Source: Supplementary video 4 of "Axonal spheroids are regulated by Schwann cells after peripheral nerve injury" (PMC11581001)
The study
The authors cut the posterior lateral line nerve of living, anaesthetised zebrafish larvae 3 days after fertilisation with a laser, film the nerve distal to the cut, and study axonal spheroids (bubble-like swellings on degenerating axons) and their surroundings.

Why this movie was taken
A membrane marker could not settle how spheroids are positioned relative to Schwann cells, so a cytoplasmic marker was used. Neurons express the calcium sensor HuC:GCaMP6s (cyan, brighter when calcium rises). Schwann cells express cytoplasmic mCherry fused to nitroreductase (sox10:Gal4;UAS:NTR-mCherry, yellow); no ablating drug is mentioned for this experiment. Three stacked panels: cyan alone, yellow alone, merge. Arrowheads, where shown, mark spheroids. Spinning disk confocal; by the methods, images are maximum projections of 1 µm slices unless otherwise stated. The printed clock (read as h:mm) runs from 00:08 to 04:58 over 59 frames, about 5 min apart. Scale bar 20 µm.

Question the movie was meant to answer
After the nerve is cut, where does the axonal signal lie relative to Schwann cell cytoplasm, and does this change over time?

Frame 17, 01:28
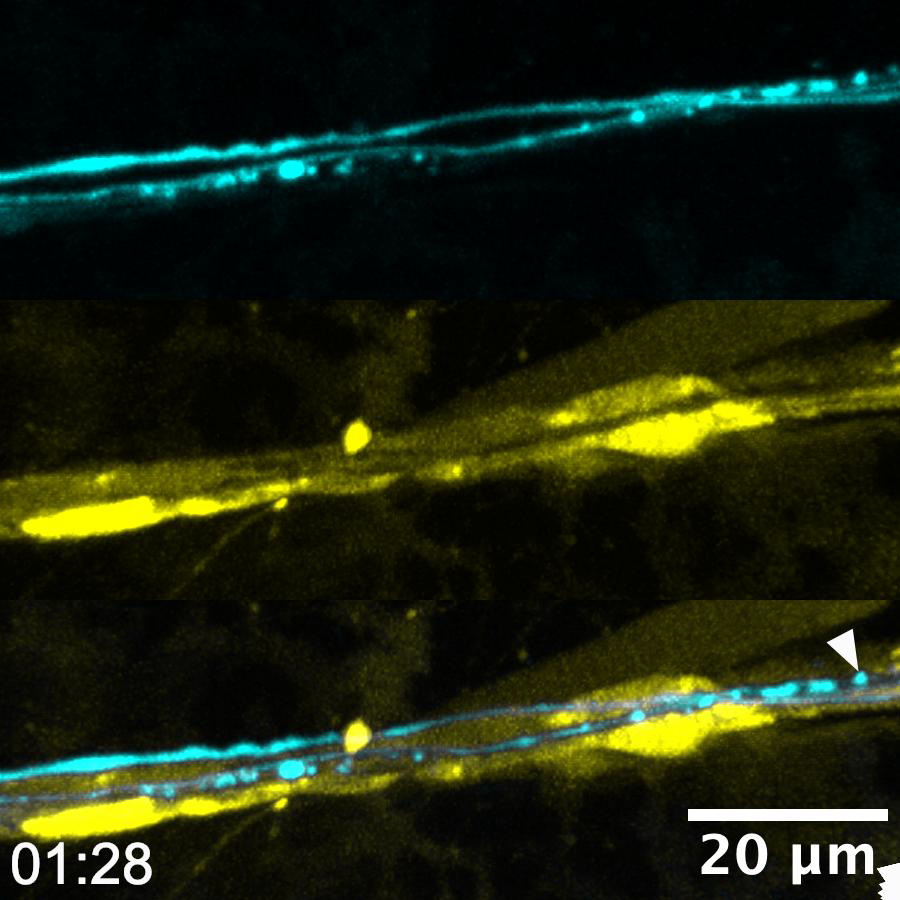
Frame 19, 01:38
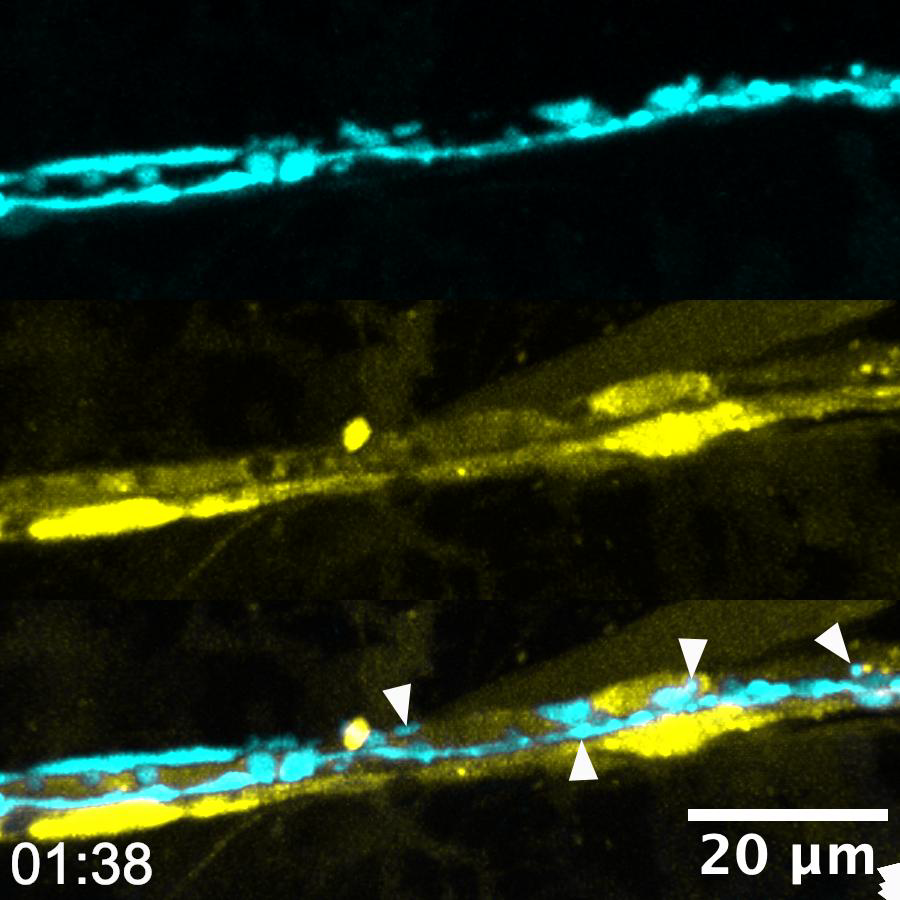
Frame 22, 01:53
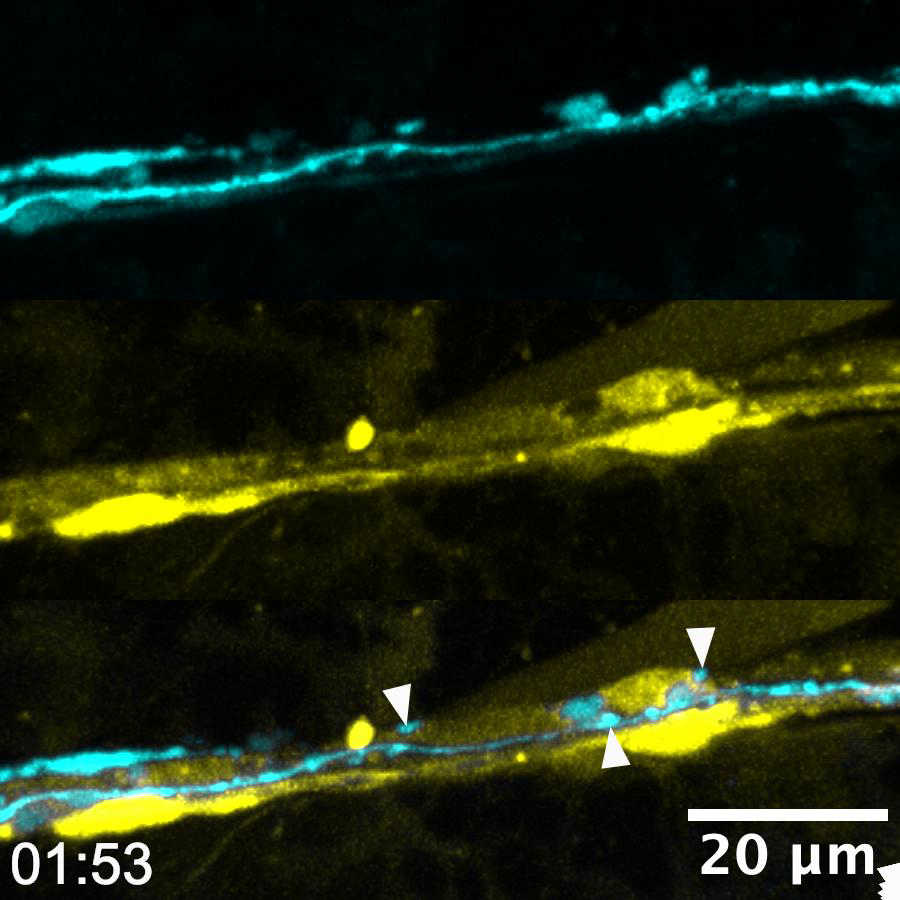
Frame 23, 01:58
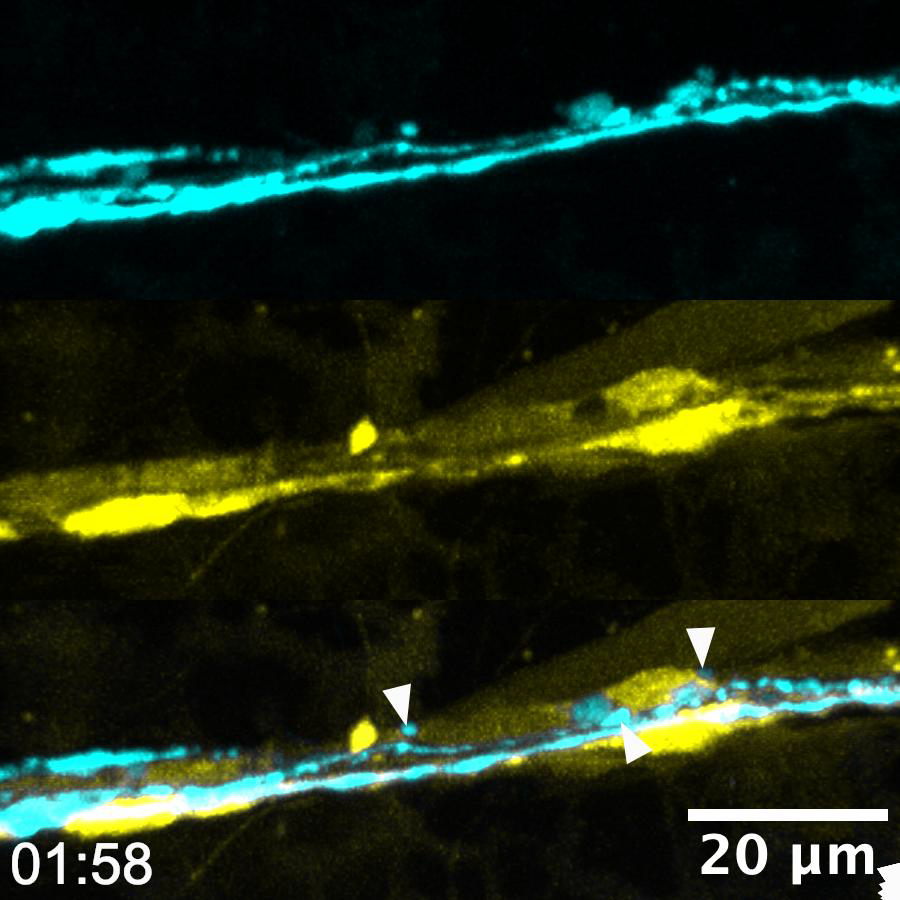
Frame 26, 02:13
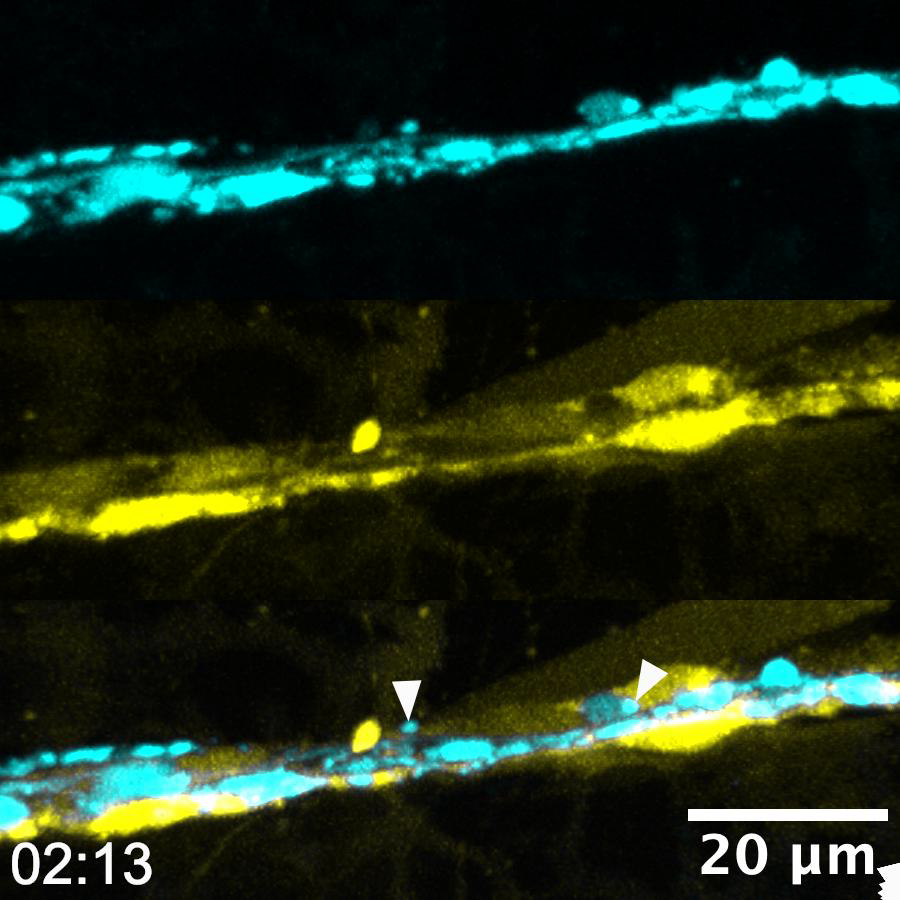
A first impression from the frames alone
Local swelling precedes the strong calcium signal. Seen: at 01:53 this strand carries a broad, dim GCaMP swelling beside the far Schwann cell. By 01:58 the whole visible strand is bright. The first axon did the reverse: it was bright and smooth, then beaded. Inference: swelling may start without a large calcium rise (osmotic or cytoskeletal failure), or a local calcium rise may start at the swelling and spread. This would separate spheroid initiation from calcium overload.

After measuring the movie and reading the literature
Dim axon swelling before its bright calcium signal
In one cut zebrafish nerve, one stretch of what is probably the last axon to light up bulges for about 35 minutes before its calcium signal becomes strong, but its brightness was already creeping up and no calcium-independent marker was filmed, so this does not show swelling without calcium.

The tests that would decide this cannot be run here: no calcium-independent marker, no optical sections, 5-minute sampling, and the swelling is cut by the image edge. The one clean comparison, in Supplementary 3, went against a general rule: its last strand is thin and smooth, flashes, then beads. So this is one swelling, on one axon, in one movie.

After a nerve is cut, its axons stay quiet, then each lights up with calcium and beads. The first reader saw the last axon swollen while dim. That is partly right. At the left edge, beside the left Schwann cell, the lower border of the dim strand bulges 0.6-1.3 µm in frames 16-22, against -0.1 to 0.3 µm in frames 4-9, 11 and 15. The strand saturates in frame 23. The lead is thus about 35 minutes, not one frame. Frame 22 is already part of the rise: the strand is about 1.5-2.5 times brighter than in frame 21, at the swelling and 20-30 µm away. Two results weaken the shape evidence: frame 10 gives a similar bulge with a poor fit, and broad total widths occur in frames 2, 7 and 10, when several dim strands lie together.

I infer, at about 65%, that the bulge is on the axon that flashes, because it lies on the dim strand, tapers into it and saturates with it. It could instead be the dimmed remains of an earlier axon, whose bright spheroid disappears just above as the patch appears, or several strands side by side.

Its calcium level is unknown. Brightness at the core creeps from 38 to 69 over frames 16-21 while the strand to the right stays at 25-35. A thicker tube fills the optical section better and looks brighter; spill from the neighbour or a real local calcium rise would look the same. The claim that swelling began without calcium is therefore not supported, nor is it excluded. Nor is swelling needed first: most beads on this axon appear after the flash where nothing had swollen.

The passages and figures of the paper that I read do not report it; Fig. 4e-f shows this experiment but crops another region. The nearest paper opened shows swellings in cut cultured axons with calcium chelated, but calcium before shape change in untreated axons. What is left as new is the order of events in a single live axon. The authors' DsRed and GCaMP movies (Fig. 1b, Supplementary Figs 1 and 3) could test it cheaply.

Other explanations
(1) Dimmed remnant of an axon that fired earlier (about 20%). For: a saturated spheroid just above in frame 15 (y about 200-218) vanishes in frame 16; dim post-flash blobs occur in frames 27-28 and in Supplementary 1; core brightness is uncoupled from the strand in frames 16-21. Against: lower, separate hump (peaks near y 204 and 216-222 at x=8, frame 16); brightens through frames 16-22, where a remnant should fade; saturates with the strand. 
(2) Several unfired strands side by side (about 15%). For: frame 10 has a similar flat broad profile at x 8-15, and frame 7 has two strands there. Against: flat profile without a valley and a rounded end in frames 20-21; lower-edge bulge. 
(3) Within the best explanation, a local moderate calcium rise causes the swelling: at least as likely as a calcium-poor swelling, given the creeping brightness. Precedent in cultured neurons: focal calcium marks spheroid sites. 
(4) Calcium starts at the swelling and spreads: absolute rise in frame 22 is greatest at the left, fractional rise is not consistently greater; 5-min sampling cannot decide. 
(5) Bleed-through: rejected, mCherry falls as the patch appears.

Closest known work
Nearest: PMC8612704 (passages read), single cut mouse sensory axons in culture. Same: prominent swellings form with extracellular calcium chelated by EGTA, so swelling without calcium entry is already in print. Differs: in untreated axons the late calcium influx precedes any obvious change in shape, opposite to this case. 
PMC7508847 (passages read), cut mouse sympathetic axons: calcium-rich spheroids grow about 400% from 20 to 80 min, spheroid calcium falls as size rises; Rho and actin are needed. There they are calcium-rich from the start. 
PMC3373918 (abstract read), oxidative stress: spheroids begin at a 2.2-fold calcium rise and are abolished without external calcium; opposite. 
PMC7886671 (search listing only): rapid reversible mechanical varicosities. 
Left as new: only the order in one axon of a live zebrafish nerve. No such report found in 7 searches.

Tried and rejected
Right-hand dim swelling as the pre-flash site: rejected, on earlier axons. Drift or repeated frames: not the cause. Bleed-through: rejected. Total width as proof: rejected, because frames 2, 7 and 10 also give 24-37 px; replaced by the lower-edge bulge. Brightening ratios beyond x=430 and at several columns between x=160 and 310: not used, contaminated. Correlation of core and strand (0.80, n=7): not decisive, carried by frame 22. Constant low calcium in the swelling: not supported, brightness creeps from 38 to 69 before the flash. Spread from the swelling: not resolvable. Repeat elsewhere: 0 clear of 5.

